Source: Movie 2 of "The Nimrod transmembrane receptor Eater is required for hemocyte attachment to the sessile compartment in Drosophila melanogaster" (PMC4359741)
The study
The authors deleted the gene eater, which encodes a surface receptor of hemocytes (larval blood cells), and examined phagocytosis and where hemocytes reside. Hemocytes can circulate or be sessile, that is, attached to the inner surface of the body wall.

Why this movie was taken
It is part of a mosaic (MARCM) test of what eater does in individual hemocytes. GFP (shown in grey) marks homozygous eater1 mutant clones; the rest of the larva is described as eater1/+ heterozygous. A companion movie shows wild-type GFP+ clones. A live third-instar larva, glued on a cooled agar pad, is viewed dorsally by fluorescence microscopy; it can still move. Besides hemocytes, some non-hemocyte somatic cells are GFP+; an out-of-focus two-cell clone at the top of the frame and the segment boundaries serve as internal references for tissue movement. Single panel; printed clock from 0 to 180 s; scale bar 100 µm.

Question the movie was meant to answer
How do the positions of the mutant GFP+ hemocytes behave over time relative to the cuticle and reference tissue, including when the larva moves?

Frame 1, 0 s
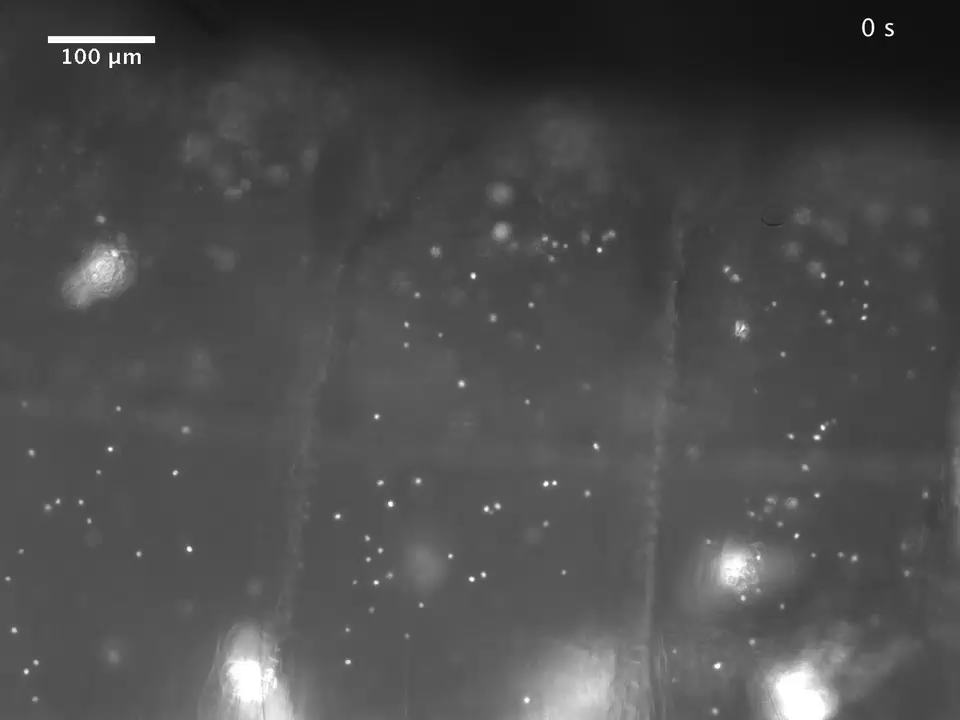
The GFP+ eater1 clones mark individual mutant hemocytes inside an otherwise heterozygous larva, so any difference in where they stay should reflect what each blood cell itself lacks, while their unmarked eater1/+ neighbours share the same body cavity unseen. Most larval hemocytes are plasmatocytes, macrophage-like phagocytes. In a normal third-instar larva, some drift in the hemolymph, which is stirred by the dorsal vessel and body-wall contractions, and many others adhere beneath the epidermis in segmental patches, exchanging with the circulating pool. Eater is a surface receptor with phagocytic roles; the test is whether a hemocyte also needs it to hold on to the body wall.

At 0 s the mutant hemocytes, probably the small, compact, roughly cell-sized points, lie across several segments between the faint segment boundaries, mostly singly, with a few pairs and loose groups. Many are in focus, so they lie near the same depth as the body wall, but depth alone cannot separate attached cells from floating ones. The much larger bright bodies are non-hemocyte somatic clones, perhaps fat body or epidermis; the blurred two-cell clone lies at a different depth. Attached cells should travel with the cuticle and boundaries when the larva moves; free cells should shift relative to them and to one another.

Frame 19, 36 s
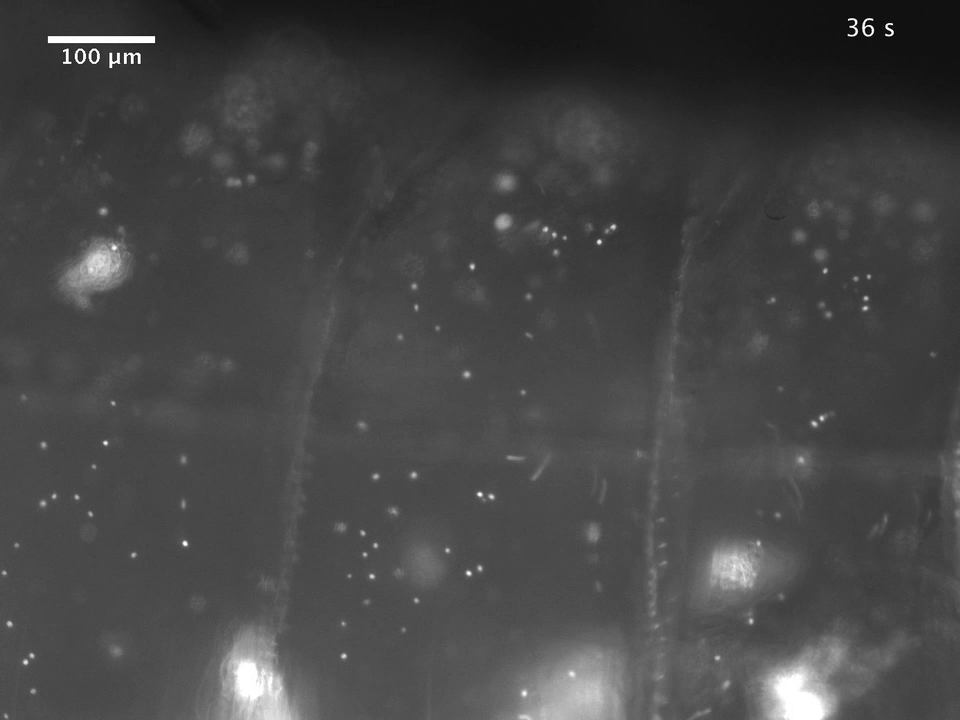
Some eater1 mutant hemocytes are being carried along the body wall rather than travelling with it, probably by hemolymph that a body contraction has set in motion. During the first 6 s a pair in the middle segment turned and slipped about 20 µm relative to its neighbours and the segment boundary. The cells then held nearly still until 30 s, so weak attachment would have been easy to miss while the larva was quiet.

By 36 s that pair and several other cells near the right-hand boundary have left their places. Hemocytes now blur into streaks pointing in different directions while the cuticle and boundary stay sharp, which fits flow past the wall better than a shift of the whole larva. Many others, especially in the left segment, moved only slightly and in step with the two-cell clone. They may be attached, wedged between tissues, or simply in slack fluid.

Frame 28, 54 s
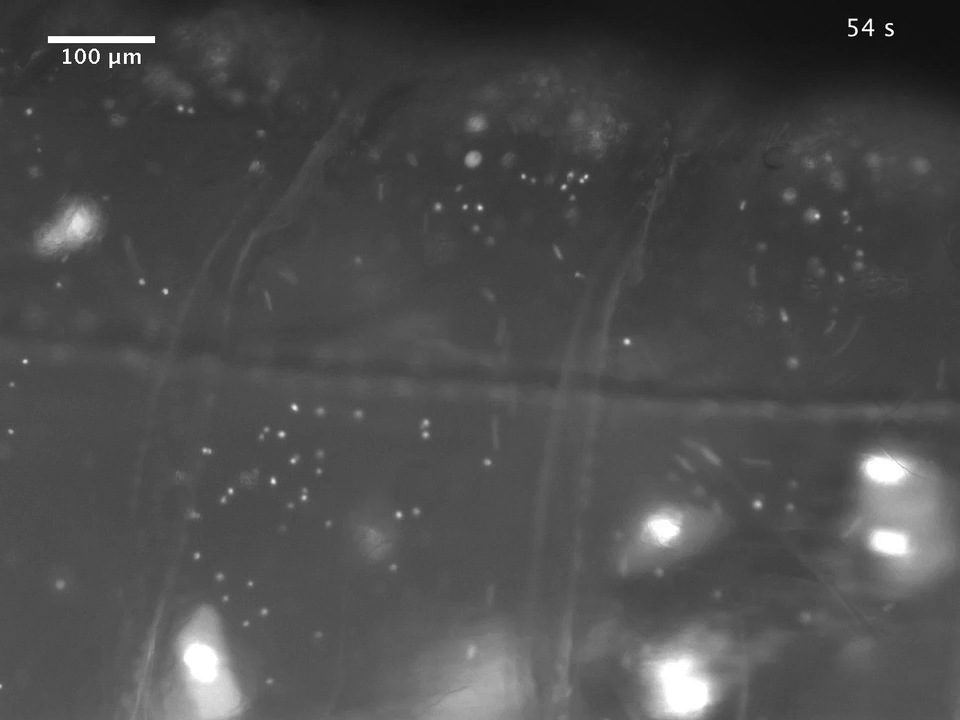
A peristaltic contraction is now stirring the hemolymph, and most mutant hemocytes in view behave like cells suspended in it. The flow seen at 36 s had died down by 40 s. The wave then ran from the right-hand segment to the left one: the right-hand segment was shortest at 46 s, the middle one lost more than a third of its length by 48 s and was regaining it at 50-52 s, and the left one shortened at about 50 s. Contracting body-wall muscle probably drives fluid ahead of it, and relaxation lets it back.

As the wall relaxed, hemocytes streaked on straight and curved paths while the clone cells stayed sharper. At 54 s their earlier pattern is no longer recognisable: they are crowded near one boundary of the middle segment and still streaming around a somatic clone. This weakens the earlier possibility that quiet cells were attached. A short row beside the two-cell clone persists, perhaps held or trapped. Since a deep clone also slid past a boundary, the scrambling of cells relative to one another is stronger evidence than displacement from the cuticle alone.

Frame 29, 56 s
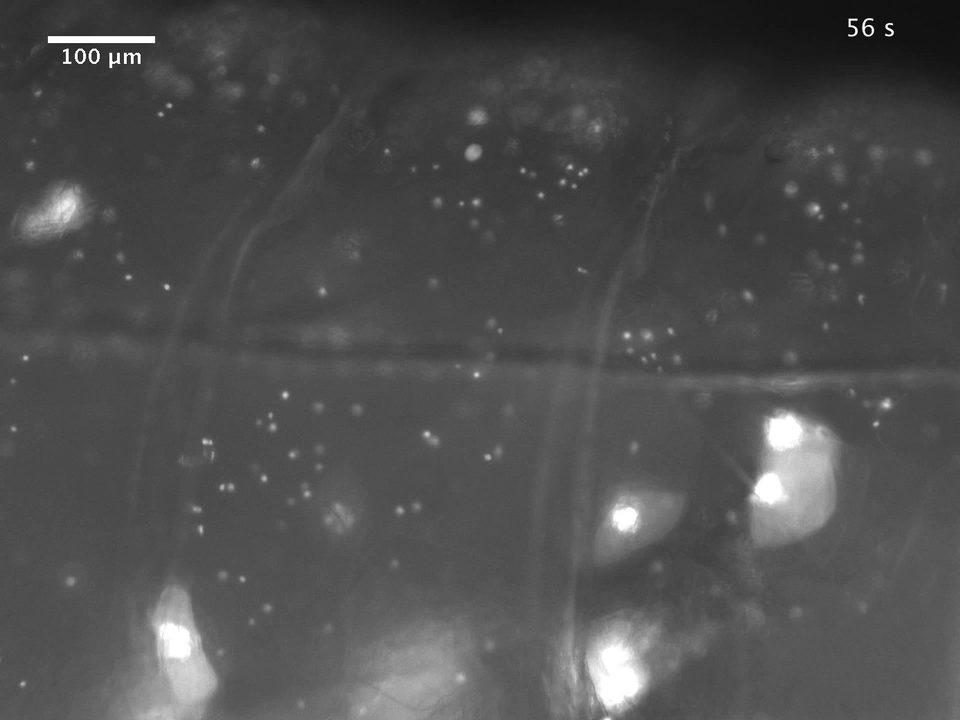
The viscera surge toward the middle segment under a body wall that stays nearly in place, and hemocytes near them are redistributed. In the right-hand segment the single clone cell slides about 30 µm and the bright pair about 100 µm, so the gap between them shrinks by about a third. The wall does not shorten with them: the boundary and the hemocyte group near the segment's upper edge shift only 5-10 µm, and the far boundary has not moved into view. The clones are therefore probably deep tissue squeezed from the far side, perhaps by contraction outside the field. The cells streaking past the single clone at 54 s are gone, and about eight hemocytes now sit just beyond the boundary where only one was visible. They may be the same cells carried there by displaced hemolymph, but 2 s is too long to trace each one.

In the middle segment the flow has largely subsided. Most hemocytes now keep their spacing and shift only about 5 µm with the cuticle, although deeper clones slide some 30 µm past them. Because many reached these places only during the last contraction, their stillness more likely reflects slack fluid or light contact than firm adhesion. The short row beside the two-cell clone again holds its place, which still fits attachment or trapping.

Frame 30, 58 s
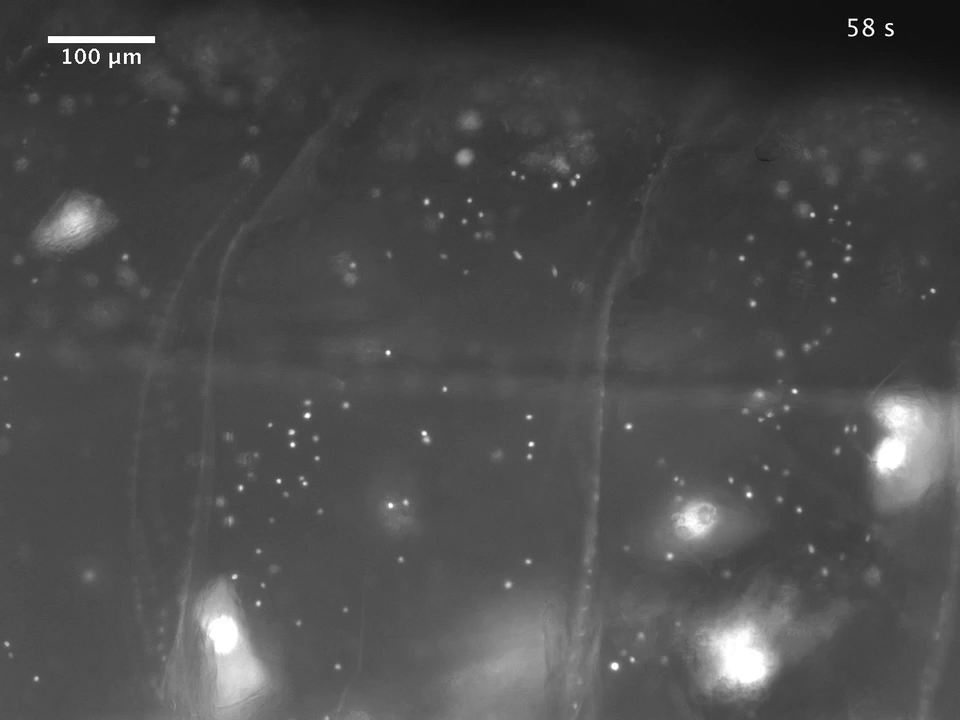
The viscera rebound under a nearly still body wall, and mutant hemocytes appear in the space the organs leave. The single clone slides about 60 µm and the bright pair at least 100 µm back toward the far edge of the right-hand segment, so the distance between them grows from about 145 to 190 µm, while the boundary with the middle segment shifts only about 10 µm. Release of pressure from beyond that segment would do this. More than a dozen hemocytes now lie between those clones, where only a few blurred ones were visible; returning hemolymph probably carries cells in, although a depth change may have brought some into view. The eight cells gathered just beyond the boundary have left, perhaps for a similar loose group farther into the segment, so that stop was temporary.

In the middle segment, deep clones slide some 45-55 µm past the wall and many hemocytes take up new arrangements, so the lull at 56 s was brief. Two close pairs there, several cells near the two-cell clone and much of the group near the upper edge of the right-hand segment shift only about 10 µm or less: they may be weakly held, or simply lie in slow fluid near the wall.

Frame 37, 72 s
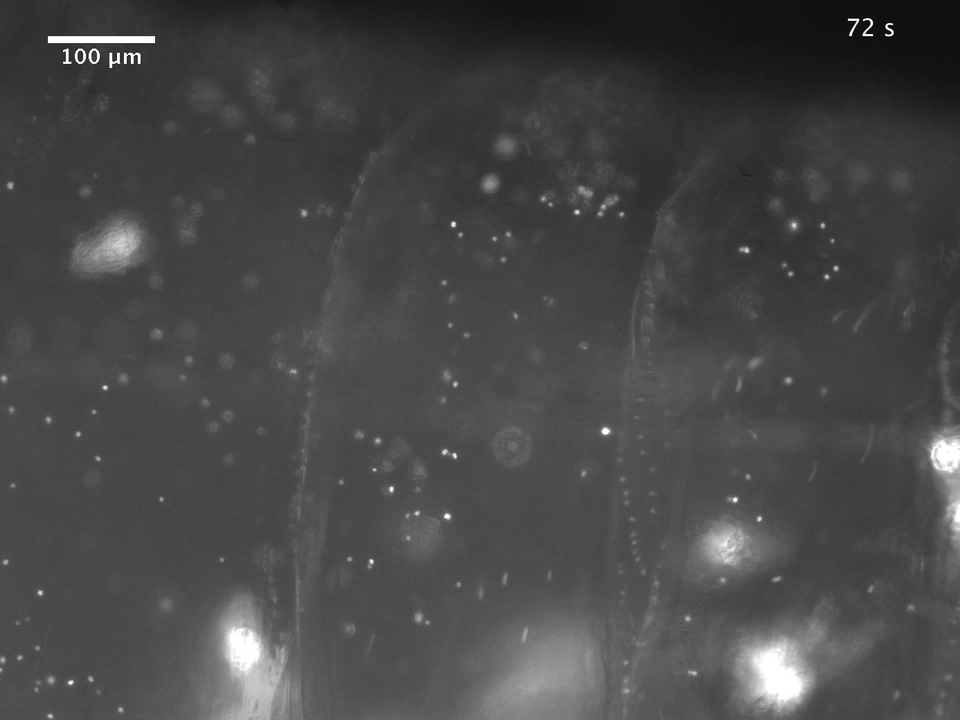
A new wave of body-wall movement is stirring the hemolymph, and most traceable mutant hemocytes still fail to keep fixed places on the wall. Through 64 s the middle segment held its length; the loose group near its left-hand boundary and the pair over a blurred clone roughly kept their pattern. By 68 s that boundary had moved about 80 µm and the segment had shortened by nearly a fifth, staying short at 72 s. The wall slid over deeper tissue: the boundary passed a large clone that moved about 35 µm the opposite way and was back by 72 s.

The group shifted broadly with the wall, but its cells exchanged neighbours and the pair is no longer recognisable, so holding still before the contraction did not show firm adhesion. At 72 s hemocytes streak through the right-hand and lower middle segments while the rows of probable cuticular denticles stay sharp. The row beside the two-cell clone broke into a looser cluster at 68 s while the clone itself tilted, and lined up again by 70 s, as cells held or trapped in deforming tissue might.

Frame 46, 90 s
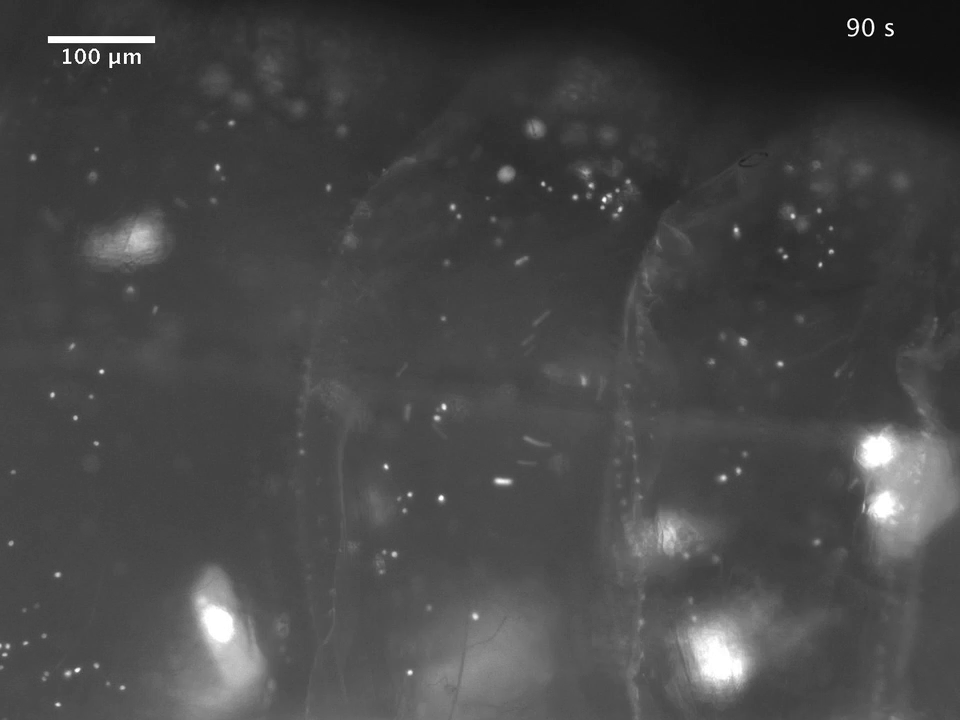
The mutant hemocytes have been through another lull and are being swept up again as a new contraction begins. The flow seen at 72 s had stopped by 76 s, and most cells then held their arrangement until 84 s. At 88 s hemocytes streaked in the middle and right-hand segments while the nearby boundaries had barely moved, so the fluid was probably pushed by body-wall muscle shortening elsewhere.

By 90 s the wall itself is deforming. The right-hand segment is about a tenth shorter and the cuticle buckles into folds, while somatic clones slide about 50 µm past the nearly fixed boundary between the two segments. Several middle-segment cells have gone and others streak past, so another quiet spell failed to indicate firm attachment.

Not every cell is swept away. A group near the upper edge of the right-hand segment and several cells in the left one keep their patterns, shifting about 15 µm. They may be weakly held, trapped or sheltered from flow.

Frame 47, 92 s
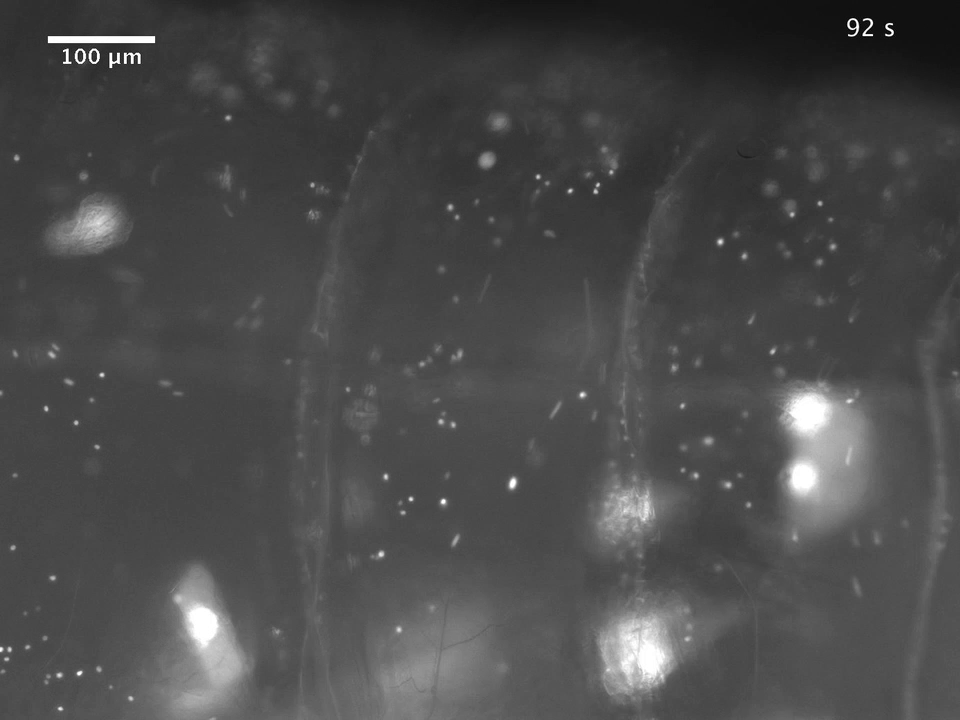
The body wall of the right-hand segment is relaxing, and hemolymph shifting with it is bringing more mutant hemocytes into view. The buckled cuticle smooths out and the segment regains roughly a tenth of its length. Its somatic clones slide about 35-80 µm toward the nearly fixed boundary with the middle segment, the bright pair farthest, so the internal tissue is moving under the wall. About nine hemocytes now lie between that boundary and the bright pair, where three were clear before, and others streak around the pair. Fluid probably carried them in, although a change in depth could have revealed some.

Newly visible cells also appear in the upper middle and left segments. In contrast, four lower middle cells and several left-segment cells stay within about 15 µm of their places, as does most of the group near the upper edge of the right-hand segment. The bunched row beside the two-cell clone spreads out again, still consistent with holding or trapping. Some mutant cells therefore follow the wall through this stroke, but whether they adhere remains unresolved.

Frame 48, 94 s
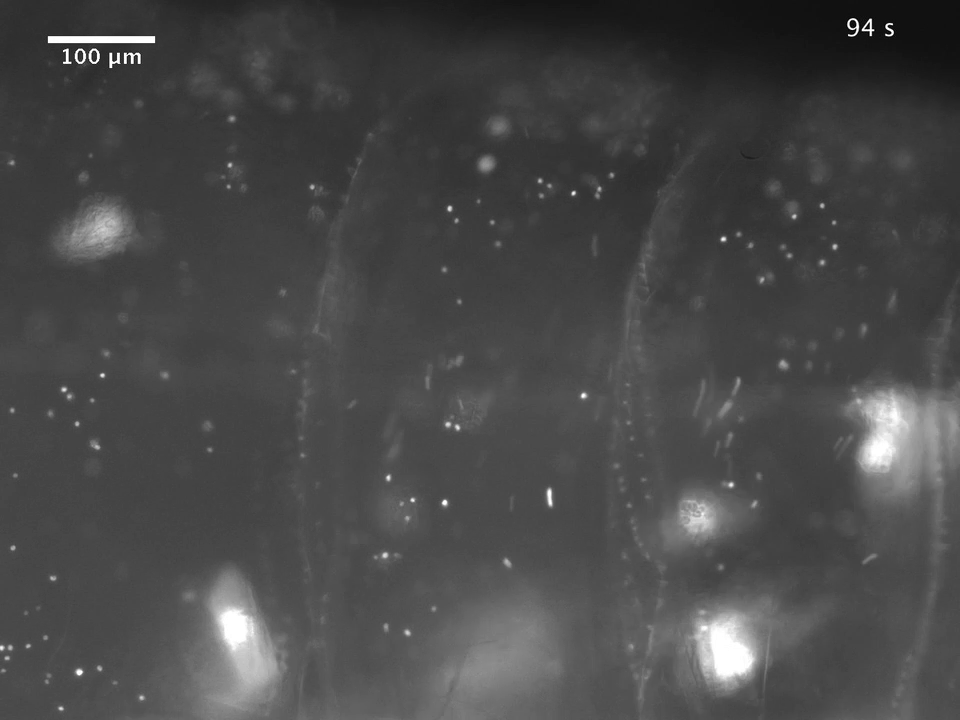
Internal tissue recoils beneath a body wall that is now nearly still, and mutant hemocytes in that part of the right-hand segment are swept along with the hemolymph. The bright pair, the single clone and the large clone below it slide about 65-75 µm away from the middle-segment boundary, roughly reversing their last slide, while the segment keeps its length. Muscle contraction elsewhere is probably pushing fluid and organs back. The pattern of nine hemocytes beside the pair is lost, and oblique streaks now cross the area. These sliding clones are therefore unlikely to be epidermal; the pitted texture of the single clone suggests lipid droplets, so fat body fits better.

Flow is uneven. Several middle-segment cells and the lower left-hand group stay within about 5 µm of their places, although a bright middle-segment hemocyte streaks past nearby. Most of the upper right-hand group holds too, and the row beside the two-cell clone persists with slight rearrangement. Weak attachment or sheltered fluid could explain this.

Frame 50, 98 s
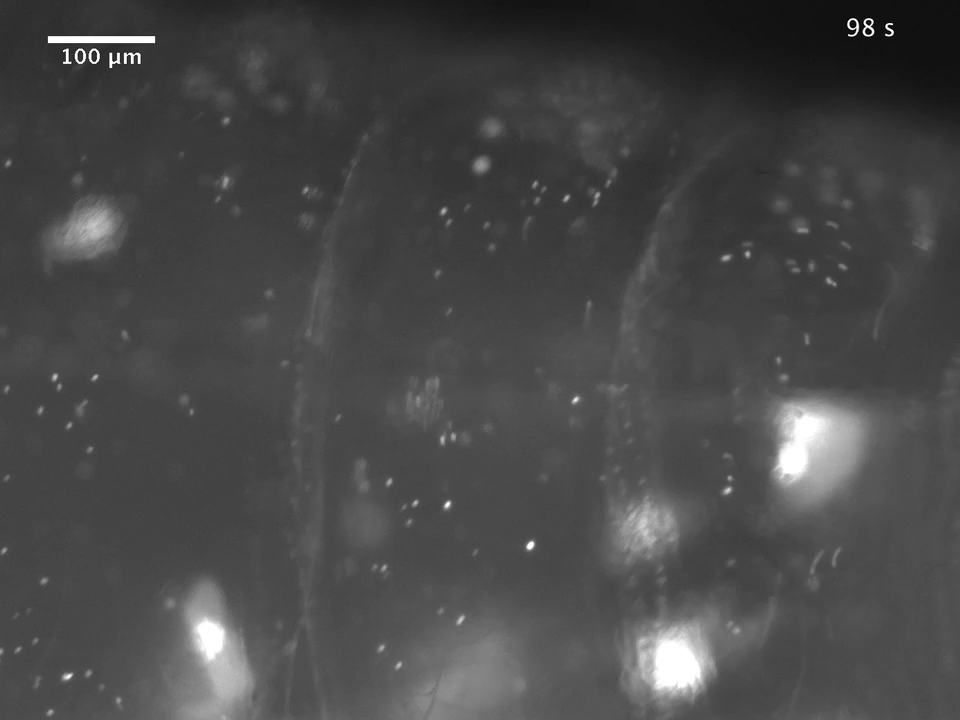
The internal organs surge back toward the middle segment beneath a body wall that shifts only about 10 µm, so a contraction is probably pushing on them from beyond the right-hand segment. The wall near that segment's upper edge buckles at 96 s and smooths out by 98 s. Most of the sliding follows: the bright pair jumps about 80 µm, while clones nearer the left segment move less, about 25 µm for the farthest, as expected if soft fat body is compressed from one side.

Hemocytes respond unevenly. The streaming cells beside the single clone are gone, and new curved streaks appear behind the pair. The bright middle-segment hemocyte travels about 40 µm, then slows. By contrast, the left-segment cells, the row beside the two-cell clone and most of the upper right-hand group keep their patterns, moving with the wall rather than the fat body. Those mutant cells are therefore not simply riding on the sliding organs, but weak adhesion and sheltered fluid both still fit.

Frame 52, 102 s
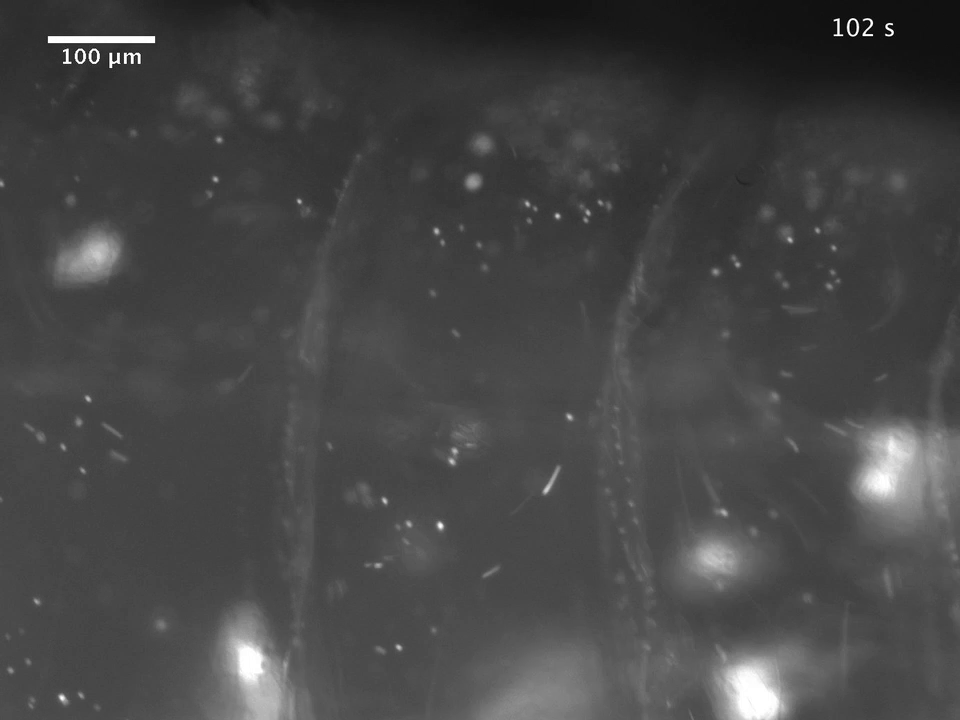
After a brief pause at 100 s, the internal organs recoil away from the middle segment, and hemolymph flow starts again under a wall that shifts only about 20 µm. The bright pair slides about 85 µm toward the far edge of the right-hand segment, and the lower left clone about 40 µm, so displacement again fades with distance from that side, as expected if pressure on soft tissue there is being released.

About a dozen mutant hemocytes resting between the single clone and the bright pair at 100 s lose their pattern, and streaks replace it. The bright middle-segment hemocyte, almost still at 100 s, probably accounts for the strongest streak about 60 µm away.

Yet the row beside the two-cell clone, several lower middle cells and much of the upper right-hand group shift in step with the wall. In the left segment, about four cells keep their spacing while streaks pass within tens of micrometres. This weakens broad fluid shelter as an explanation there, but weak attachment, trapping or a slower layer nearer the wall all remain possible.

